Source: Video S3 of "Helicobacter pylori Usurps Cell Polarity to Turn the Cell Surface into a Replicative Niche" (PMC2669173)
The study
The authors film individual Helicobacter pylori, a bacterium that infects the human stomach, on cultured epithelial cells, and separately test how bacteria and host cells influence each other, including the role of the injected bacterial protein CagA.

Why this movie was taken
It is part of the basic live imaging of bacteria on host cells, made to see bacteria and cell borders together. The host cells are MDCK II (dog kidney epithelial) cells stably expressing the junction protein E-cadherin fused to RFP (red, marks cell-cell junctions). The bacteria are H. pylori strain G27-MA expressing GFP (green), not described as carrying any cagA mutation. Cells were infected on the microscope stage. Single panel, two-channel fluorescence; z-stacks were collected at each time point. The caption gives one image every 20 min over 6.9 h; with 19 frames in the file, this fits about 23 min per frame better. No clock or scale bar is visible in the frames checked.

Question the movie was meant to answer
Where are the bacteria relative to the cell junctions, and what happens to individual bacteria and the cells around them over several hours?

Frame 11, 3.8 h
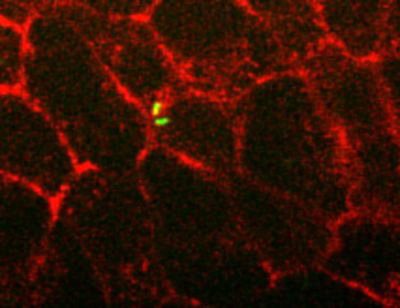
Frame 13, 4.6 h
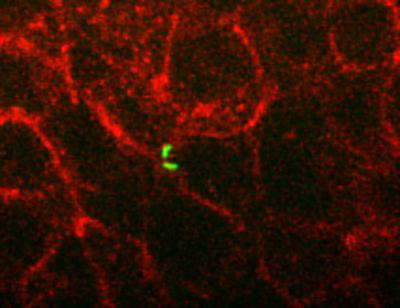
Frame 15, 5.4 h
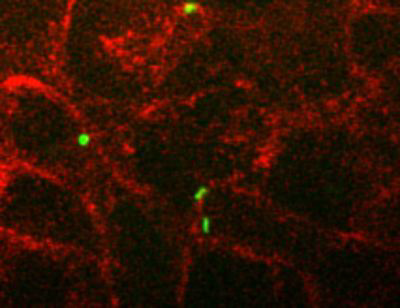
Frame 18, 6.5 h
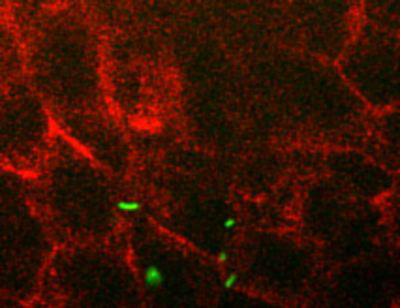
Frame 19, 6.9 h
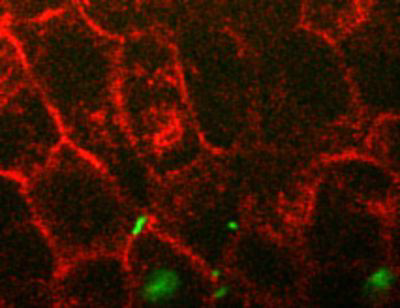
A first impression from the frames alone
Host junction remodelling may be what separates the sister bacteria. Seen: the daughters keep a tight angled arrangement from 3.5 to 4.6 h, then both turn and part by 5.0 h; at 5.4 h a short E-cadherin contact joins their two sites, and at 5.8 h three bacteria lie in a line along it. Their separation coincides with faster sliding of the sheet. Inference: a many-way host vertex may have resolved into a new contact (a neighbour exchange), carrying an attached sister with each end. Bacterial spread along epithelia would then be partly powered by host tissue flow. Bacterial crawling or sliding along the contact is the alternative.

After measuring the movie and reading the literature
Sister bacteria part along an existing cell border
In one pair of newly divided Helicobacter on a moving sheet of dog kidney cells, the sisters part along a cell border that already existed, so a newly made border did not start the separation, although what moves them is unknown and the host cells may swap neighbours later.

Helicobacter pylori settles on borders between epithelial cells and divides there. Here one bacterium at a cell corner has divided by 3.5 h and its daughters later part. The first reader proposed that the host sheet parted them, by resolving a many-way corner into a new contact. Outlines through depth, myosin inhibition and non-swimming bacteria would be needed to settle the cause; none is available. Everything below concerns one pair in one movie.

The parting is real: the gap is 14-16 px through frame 13, 26 px at frame 14 and 68 px at the end. Both bacteria turn as it starts. A third body at frame 16 is probably a product of the upper sister's division.

The proposed cause fails on two points. The gap opens at ordinary sheet speed (17 px per frame); the fast slide (40 px) comes one step later. And the contact is not new: automatic segmentation from hand-placed seeds finds it in 100% of runs at frames 11-13, before the parting, while the two cells that would have to lose contact to create it touch in 0% of runs in 8 of 8 frames.

What does part them is less clear. With hand-placed corners, the upper sister goes from 25 to 4 px from the far corner over frames 13-16 while the lower keeps its place, and the outer corners do not measurably separate (-2 px, 95% -16 to +11). This favours movement along an existing border. Three results speak against it. The border itself lengthens from 36 to 53 px over frames 13-15. In the first step the upper sister gets no nearer the far corner. And host patches 30 px apart shift by 6-11 px per frame relative to each other, as much as the sisters do. Passive stretching by the host therefore remains a serious rival.

A different neighbour change may occur late: the left/right contact disappears and a top/bottom contact appears at frames 16-19. It follows the start of parting, and the same segmentation shows a doubtful version at frame 13.

Sisters also become separate bodies in the DIC movies (in S1, 5 of 5 divisions marked by the authors' labels), which carry no junction label; in S4 the cluster stays together. The paper already reports junctional bacteria dividing while host cells move, and prints the row of three. What is added is small: in this pair, the border along which the sisters part was there first.

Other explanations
1. Passive stretch or drag by the host with no neighbour change: about 0.28. For: T/R lengthening at frames 13-15, host deformation of similar size. Against: outer corners do not measurably separate over frames 11-16, with wide errors.
2. A neighbour exchange starts the parting (first reader): about 0.08. For: several cells meet near the pair, and T/R grows after frame 13. Against: T/R exists before and L/U never touch. A LATE exchange of another kind is suggested: left/right contact falls from 31 px (frame 11) to 0 (frames 16, 17, 19), and top/bottom appears in 60, 100, 100% of runs, 7-17 px long. It follows the start of parting. Since T/R then measures 43 to 66 px and the gap goes 41 to 68 px at frames 17-19, host change may contribute late. The same segmentation gave a false-looking top/bottom contact at frame 13 (92%), so the exchange itself is only about 0.4.
3. Projection, focus or segmentation artefact as the whole story: about 0.05. Against: the gap grows in every step from frame 13 to 19.
4. Another bacterium replaces a sister: about 0.04. Size and order are continuous through frame 15.

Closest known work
Nearest: PMC2669173 (source, opened). Same movie and row of three; it reports that dividing bacteria stay over junctions while host cells move. Left as new: only the check that this pair parts along a contact already present, plus an uncertain late neighbour change.
PMC3093365 (opened, keyword passages): same group, Hp microcolonies at MDCK junctions in fixed samples; no sister tracking in those passages.
PMC7419657 (opened, keyword passages): Leptospira crawl on kidney cells including MDCK; bacterial movement on host surface, but a different organism and a seconds scale.
PMC2869327 (opened, keyword passages): host cells rearrange into multicellular junctions where Listeria invades; not sister separation.
PMC6497225 (abstract only): Hp in gastric glands; not single-cell time-lapse.
Searches returned no title or abstract on neighbour exchange separating sister bacteria.

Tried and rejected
Separate host flow at each sister by template matching: upper windows correlated at 0.45-0.61, not trusted. Link between sheet speed and parting: the first step precedes the fast slide. Reading the frame 15 line as the left/right contact: dropped after following branches to frames 16-17. My first report's statement that the T/R contact shows 'no growth' is withdrawn: it is no longer than at frames 11-12, but it does lengthen over frames 13-15. Watershed lengths at frames 13-14 are not used as measurements. S4 cannot test vertices.

